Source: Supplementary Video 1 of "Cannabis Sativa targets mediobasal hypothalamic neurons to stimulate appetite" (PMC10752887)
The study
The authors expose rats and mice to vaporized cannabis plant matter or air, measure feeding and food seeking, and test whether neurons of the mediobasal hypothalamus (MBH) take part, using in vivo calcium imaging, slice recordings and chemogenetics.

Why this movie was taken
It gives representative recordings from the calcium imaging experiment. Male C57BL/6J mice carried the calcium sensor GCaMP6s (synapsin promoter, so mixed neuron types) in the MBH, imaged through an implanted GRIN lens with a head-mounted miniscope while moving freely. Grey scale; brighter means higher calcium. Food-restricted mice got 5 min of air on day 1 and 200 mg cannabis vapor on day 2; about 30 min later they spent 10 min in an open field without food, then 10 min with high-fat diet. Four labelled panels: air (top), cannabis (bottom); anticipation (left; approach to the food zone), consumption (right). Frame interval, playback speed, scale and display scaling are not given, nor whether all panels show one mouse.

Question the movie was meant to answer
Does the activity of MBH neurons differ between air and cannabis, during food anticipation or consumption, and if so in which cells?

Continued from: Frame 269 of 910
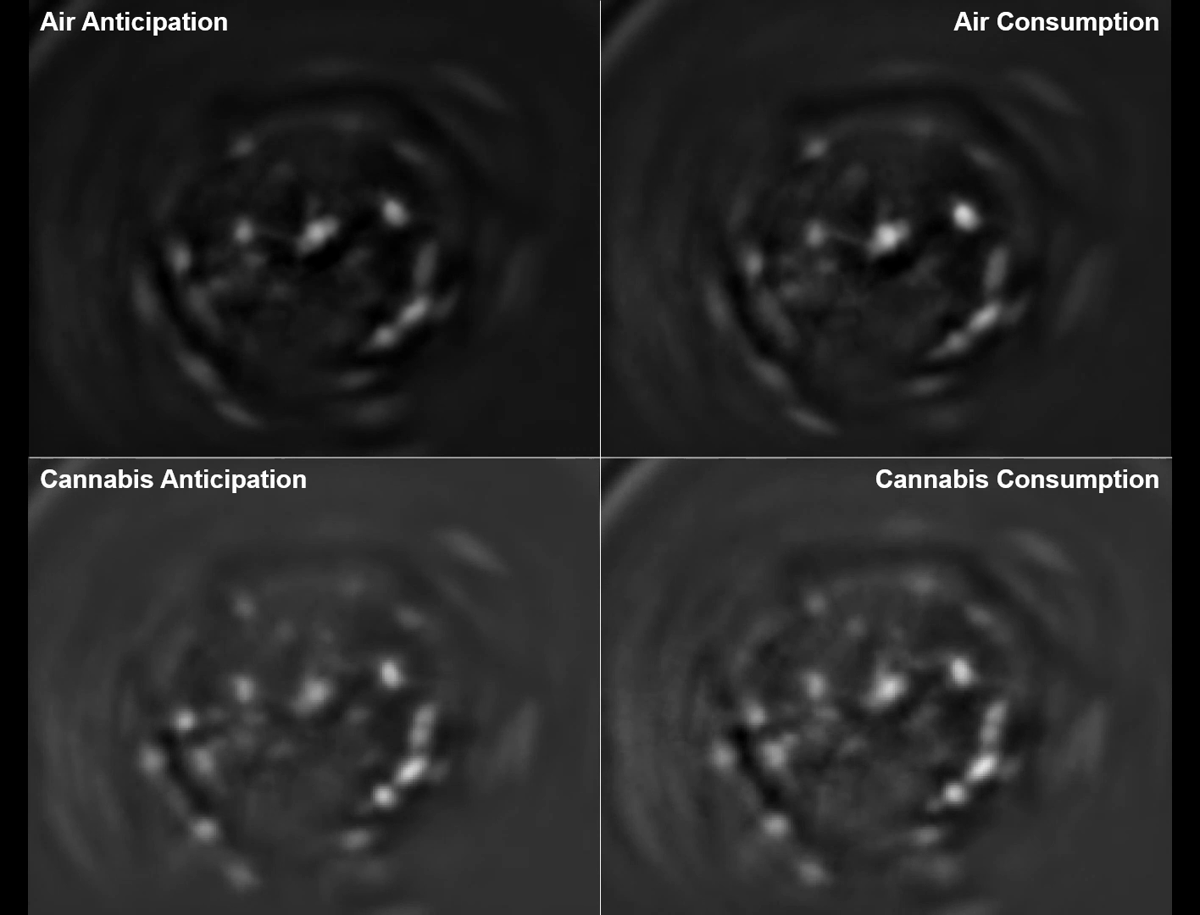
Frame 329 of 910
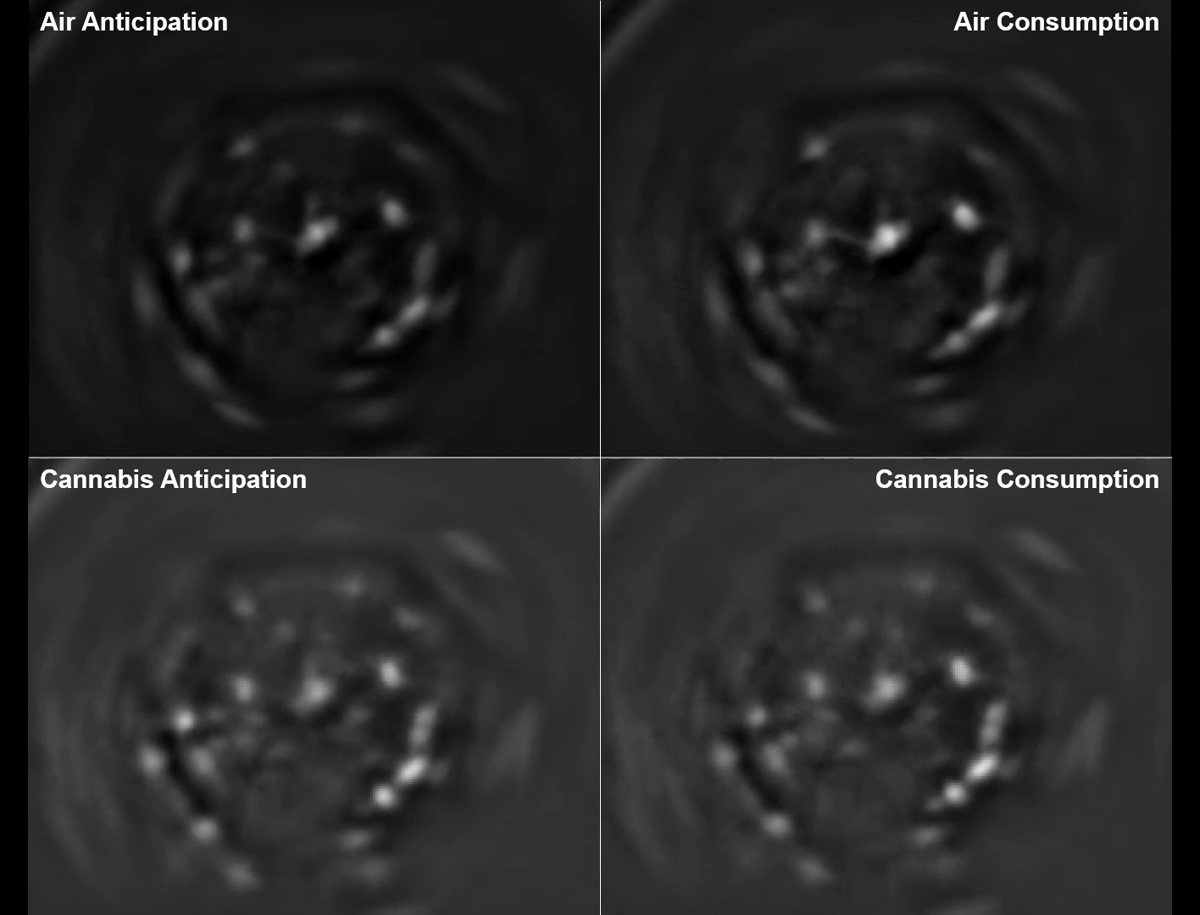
During air consumption, the hypothalamic neuron beside the central one falls to its dimmest level so far, near frame 315, about a third below its recent peak, and then starts to recover. The central neuron and the dimmer-flank cells stay near their high levels, so this is a selective loss, probably a pause in firing from reduced excitation or added inhibition, and it happens without cannabis.

Under cannabis consumption, the mid-rim cell, the central neuron and the dimmer-flank group fade by about frame 300, rebound briefly near frame 315 except in the central neuron, and then slip again. The neuron beside the centre dips with them, near frame 287, and partly recovers. A shared drop in excitatory drive could do this, but the dark surrounds soften too, so part of the fall may be pooled fluorescence or focus. Because that neuron falls with the group here, this stretch weakens the suggestion of mutually inhibitory inputs.

During cannabis anticipation, the mid-rim cell brightens and an inner dimmer-flank cell rises only briefly, while the neuron beside the centre weakens. Under air anticipation, the cell on the central neuron's other side loses its recent gain and the neuron beside the centre dims by about a sixth, as the mid-rim cell rises slightly.

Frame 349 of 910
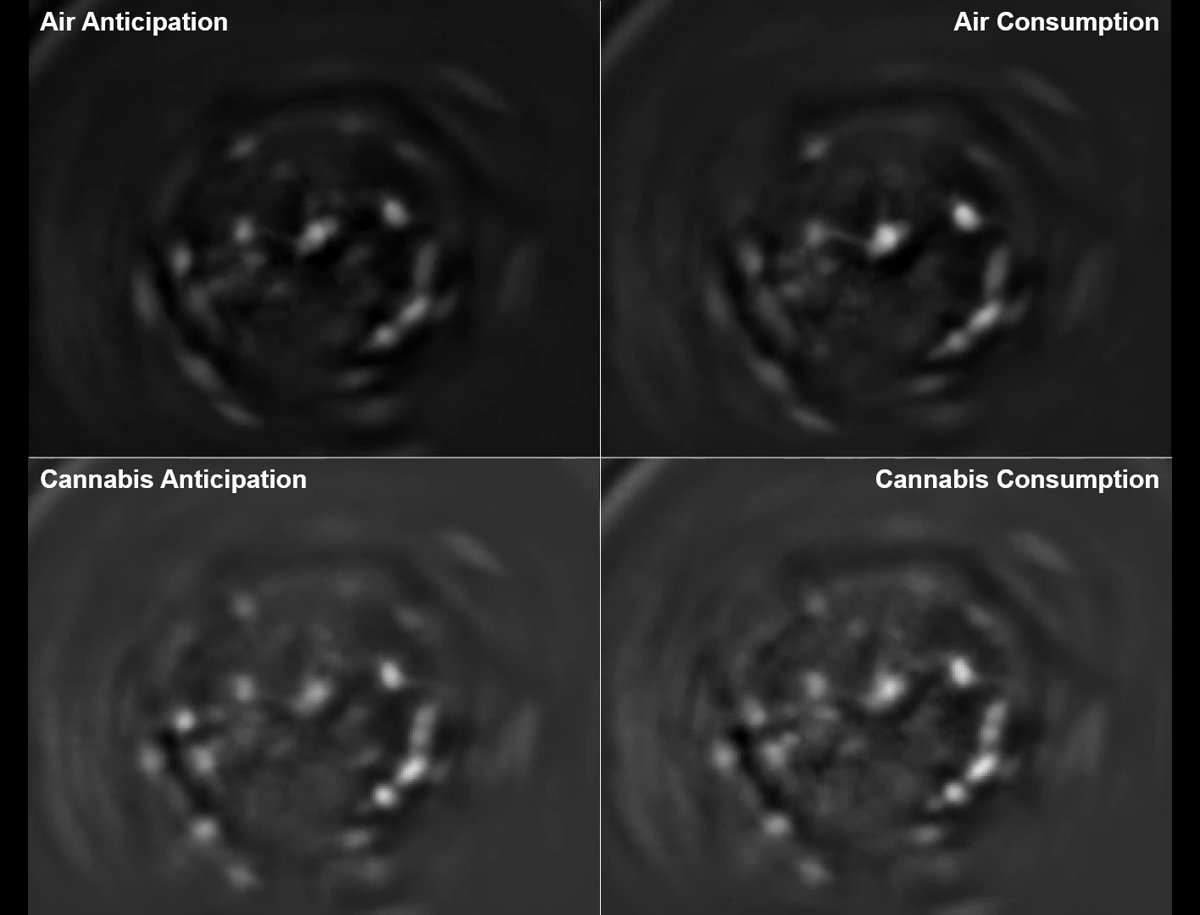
Under cannabis, part of the hypothalamic population partially recovers during consumption. The central neuron and the inner and outer dimmer-flank cells regain signal, while the upper-rim cells stay low and most of the flank chain barely changes. The neuron beside the centre brightens with them, again giving no support to mutual inhibition. Returning excitatory drive to some of these cells is possible, but fine texture and dark surrounds sharpen at the same time, so a focus or background change probably contributes. The repeated sharpening and softening also means each shared rise or fall should not be counted as a separate network event.

During cannabis anticipation, the mid-rim cell loses its recent gain while an inner dimmer-flank cell and the neuron beside the centre brighten, so the earlier rise was not one lasting response.

Under air consumption, the neuron beside the centre continues to recover from its pause while the mid-rim and uppermost dimmer-flank cells dim by a tenth or more. During air anticipation, the cell on the central neuron's other side regains about a fifth of its brightness. Recovery of one neuron as others fade again favours cell-specific changes in firing over a uniform optical effect, and none of it requires cannabis.

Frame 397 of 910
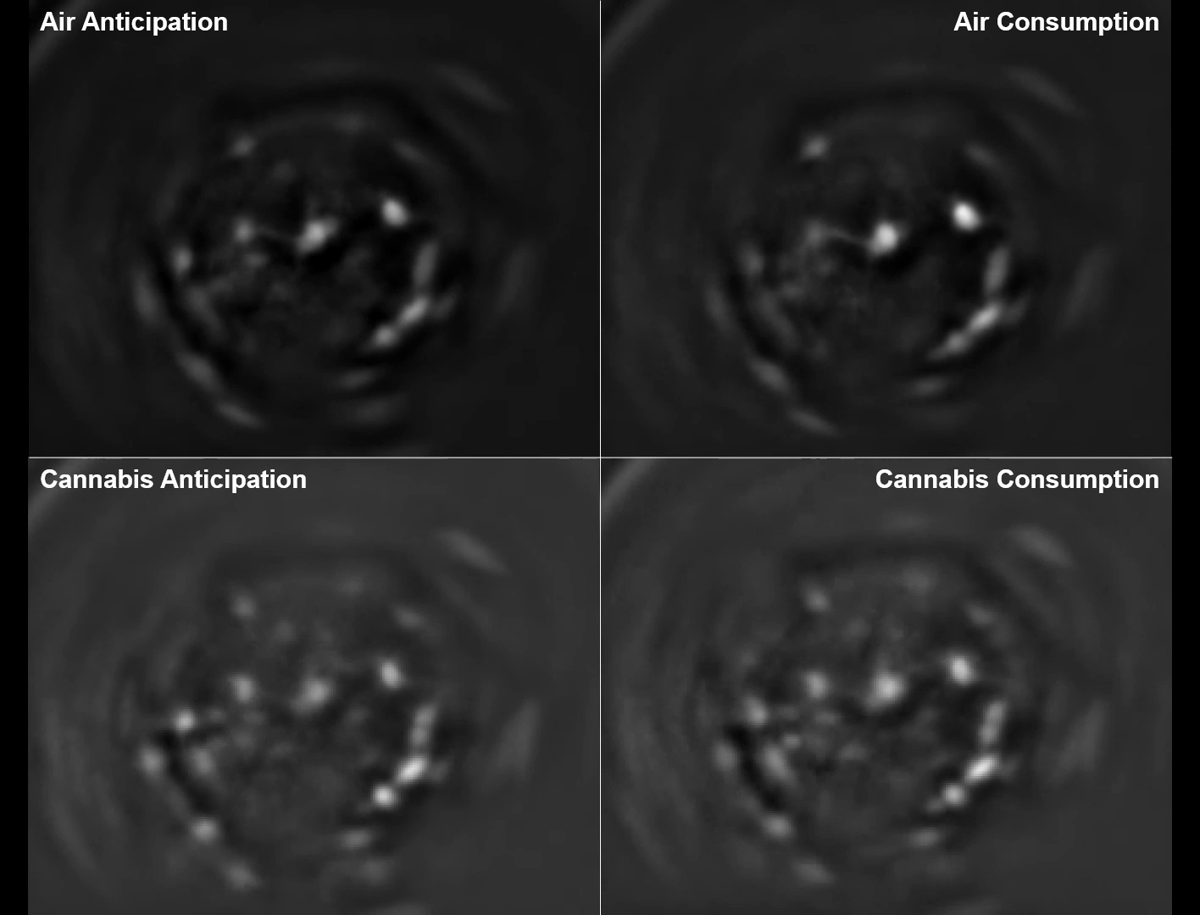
Under air, the hypothalamic neuron beside the centre gains calcium in both recordings: by about 30% during anticipation and about 20% during consumption, where this completes its recovery from the earlier pause. The second chain cell brightens with it in both, suggesting the two share a source of drive. During air consumption the uppermost dimmer-flank cell and the cell on the central neuron's other side fade over the same period, opposite directions that argue against uniform rescaling. Such strong fluctuations do not require cannabis.

Under cannabis, the same neuron goes the other way, losing a little calcium in both recordings. During consumption, the recovery of the dimmer-flank neurons also does not last: the inner cell regains contrast near frame 385, then fades and spreads at the end, and its outer neighbour weakens. Waning synaptic drive could explain this, but softening reaches across the field, so focus or pooled fluorescence remains a plausible contributor. During cannabis anticipation, the inner flank cell also loses its compact signal, so its earlier gain was probably temporary.

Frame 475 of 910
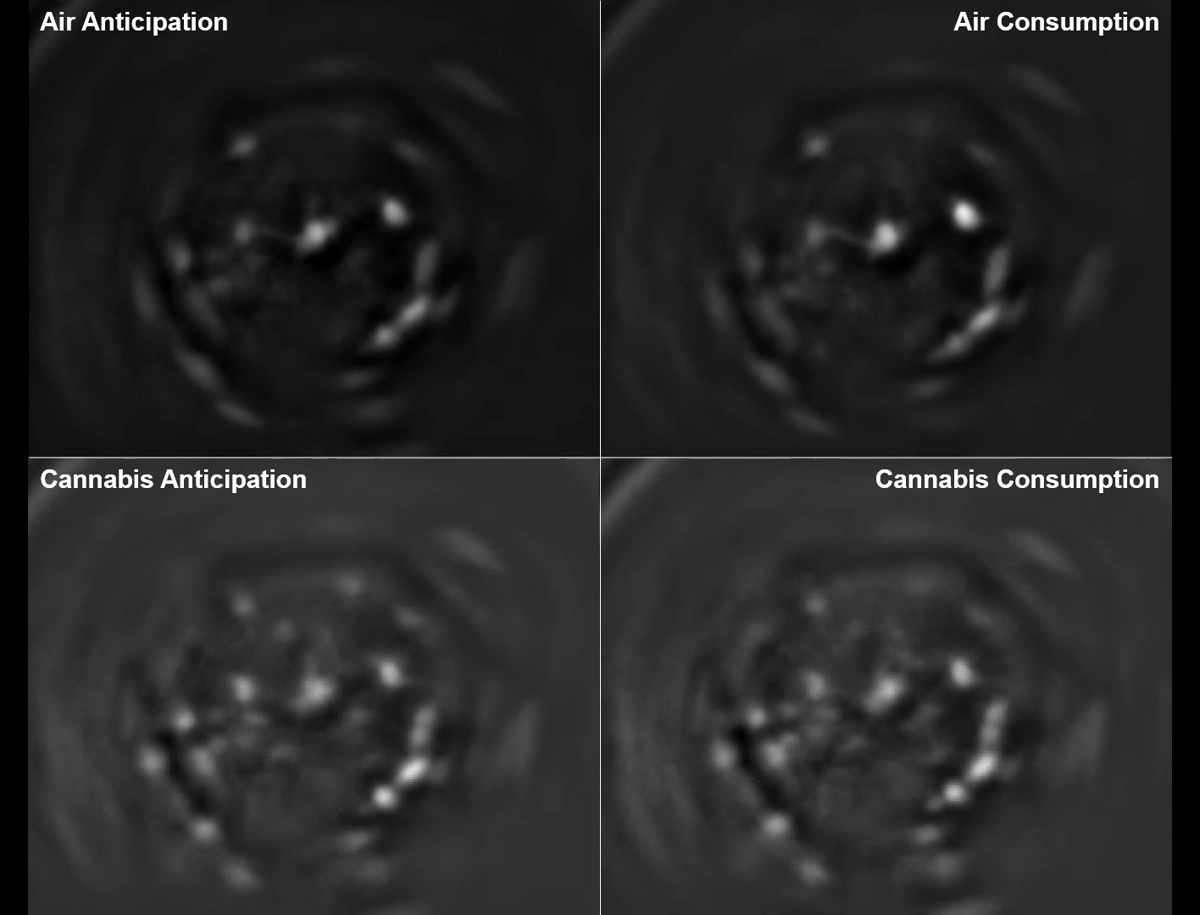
Under air, the hypothalamic neuron beside the central one pauses reversibly during anticipation: it loses about a fifth of its brightness by frame 427, is back at its starting level by about frame 455, and then weakens again. A temporary drop in excitatory drive or a bout of inhibition could do this. The same cell has dipped and recovered during both consumption recordings, so pausing looks like part of its ordinary behaviour rather than a drug effect. An upper-rim cell rises to a peak near frame 455 as the uppermost dimmer-flank cell loses about a fifth. Air consumption changes little.

During cannabis anticipation, the outer neuron next to the chain fires a second, smaller bout: it brightens within a few frames near 417 and decays slowly, the time course expected of a GCaMP6s transient. The mid-rim cell brightens modestly as the uppermost dimmer-flank cell fades.

Under cannabis consumption, the central neuron, the one beside it and the uppermost dimmer-flank cell dip until about frame 430 and then recover in part or fully, while the outer dimmer-flank cell ends brighter. The shared dip fits a brief fall in common drive, but fine texture sharpens late, so focus or background may contribute.

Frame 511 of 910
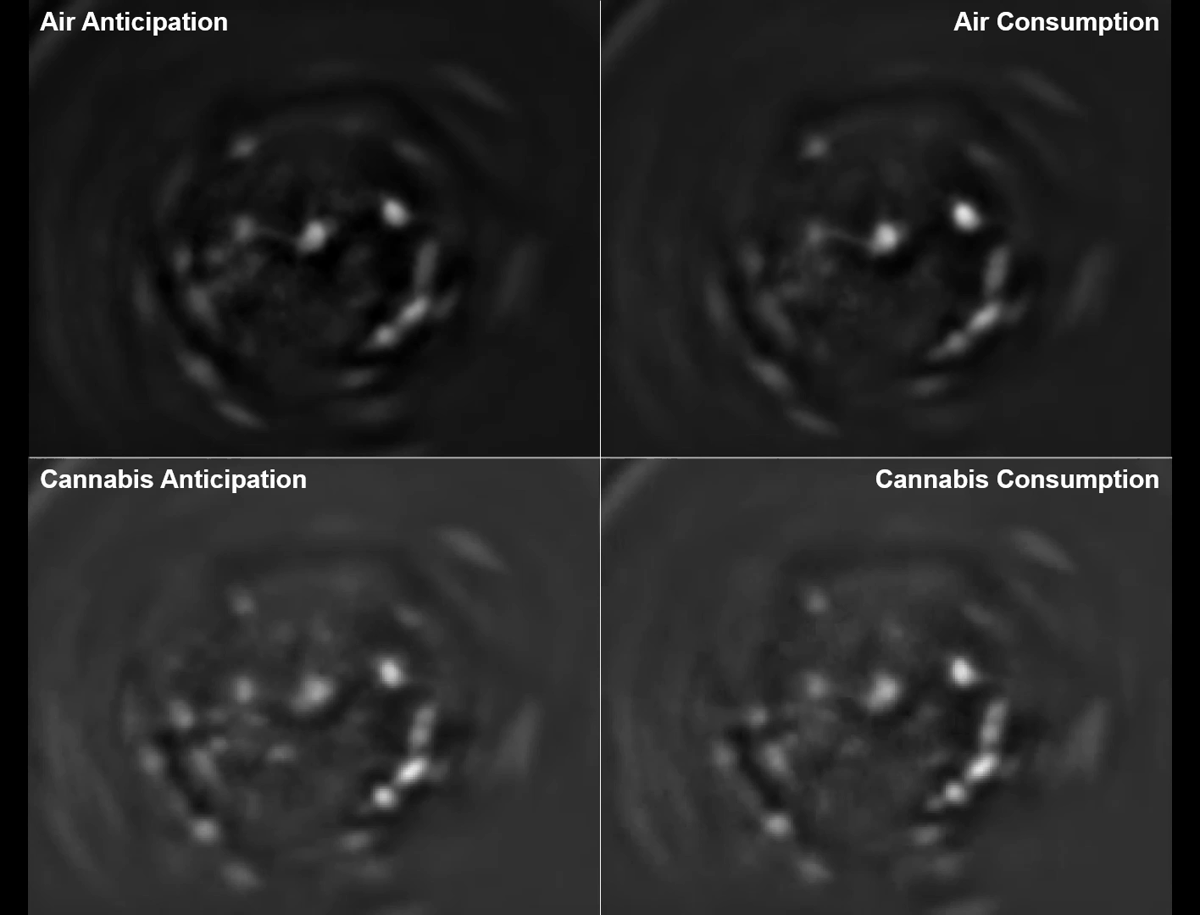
Under cannabis, two sets of hypothalamic neurons part in the same way in both recordings. The neuron beside the centre gains about a fifth in brightness during consumption and during anticipation, while the uppermost and outer dimmer-flank cells and the mid-rim cell fade by about a sixth to a quarter in each. During consumption the second chain cell rises too and the cell on the central neuron's other side falls. Opposing drive to the two sets would fit, as would independent inputs that happen to diverge; the movie shows no connections. The dark surrounds soften with the fading cells, so pooled fluorescence or focus may add to their loss, but cannot explain the simultaneous gain.

During cannabis anticipation, a small neuron between the centre and the dimmer flank brightens by about a quarter, and the mid-rim cell's earlier gain is over, so that was a limited bout rather than a lasting drug effect.

Under air anticipation, the inner dimmer-flank cell grows more distinct and the neuron beside the centre brightens slightly as the uppermost flank cell dims. Air consumption barely changes, consistent with stable firing but also with slow sensor signal.

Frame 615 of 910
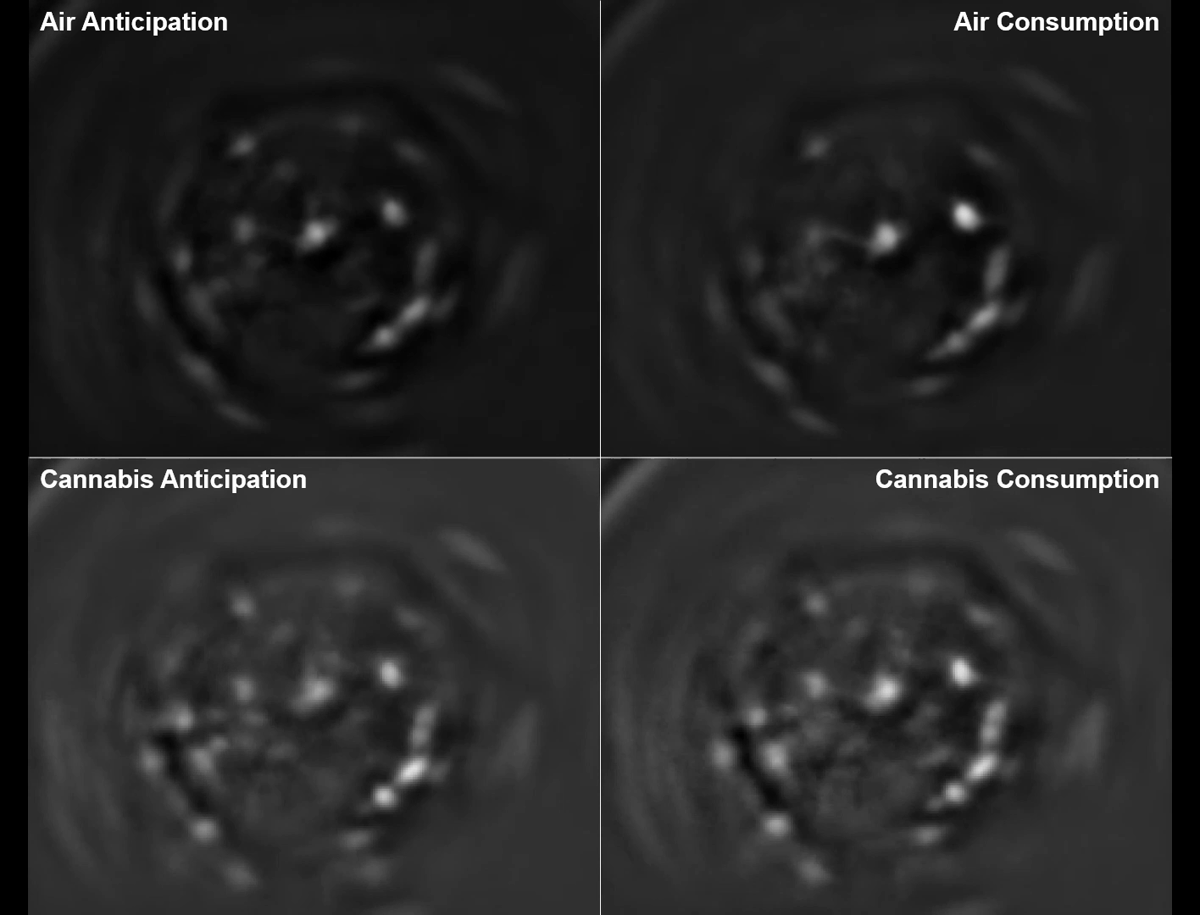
Under cannabis consumption, two sets of hypothalamic neurons trade places. The neuron beside the centre first climbs to a peak near frame 580 while the dimmer-flank, mid-rim and other-side cells sit at their lowest, then it begins to fall. From about frame 600 the dimmer-flank, mid-rim and other-side cells brighten abruptly together; the central neuron has been rising since about frame 555. Much the same set rose together earlier, so a recurring shared excitatory input, or release from inhibition, is possible. Dark surrounds and fine texture sharpen at the same moment, so a focus shift remains a rival, though it would not readily dim the neuron beside the centre.

During cannabis anticipation, the neuron beside the centre peaks near frame 529 and then falls quickly back by about a fifth. A small cell between the centre and the dimmer flank peaks with it and fades back toward background, probably ending a bout.

Under air anticipation, the neuron beside the centre loses about a quarter of its brightness over the interval, with a partial rebound near frame 567, and the second chain cell dims with it. That selective loss does not require cannabis. Air consumption drifts down slightly in the central and other-side cells.

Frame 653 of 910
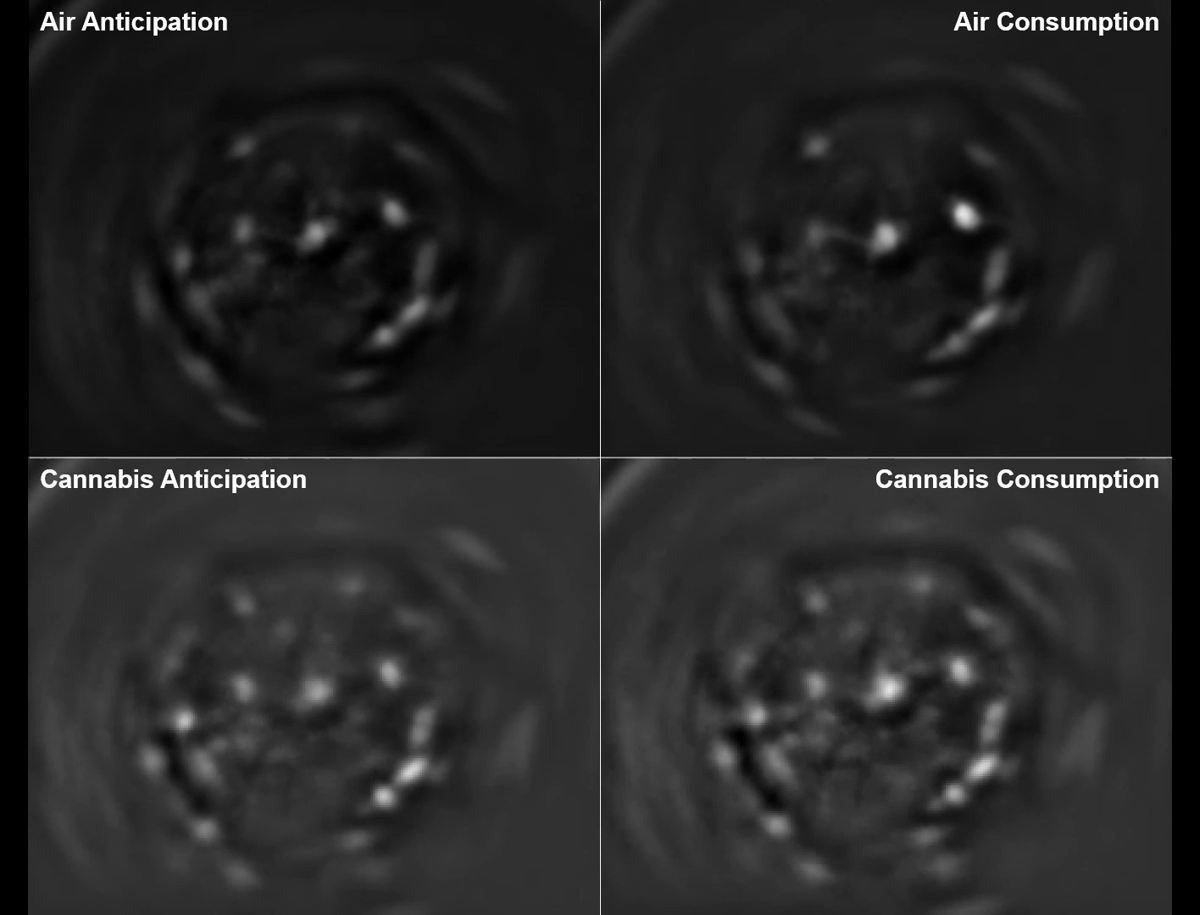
Under cannabis consumption, the two sets of neurons move in opposite directions again. The neuron beside the centre loses about a fifth of its brightness, mostly by frame 637, and the second chain cell falls with it. Over the same period the uppermost dimmer-flank cell and the mid-rim cell brighten by nearly a fifth and the outer dimmer-flank cell by less, with the central neuron slightly up. Only the inner dimmer-flank cell fades and spreads. The dark surrounds remain sharp, so a field-wide focus change explains this poorly; opposing synaptic drive, or inhibition of one set by the activity of the other, is possible, though no connection is visible. The group's abrupt rise has therefore so far continued in most of its members.

During cannabis anticipation, the uppermost dimmer-flank cell also brightens strongly, by more than a quarter, as the neuron beside the centre weakens, the same pairing.

Under air anticipation, the cell on the central neuron's other side gains about a quarter while the neuron beside the centre edges up. During air consumption, the other-side, mid-rim and uppermost dimmer-flank cells show a small shared rise near frame 637, so this group can rise together without the drug.

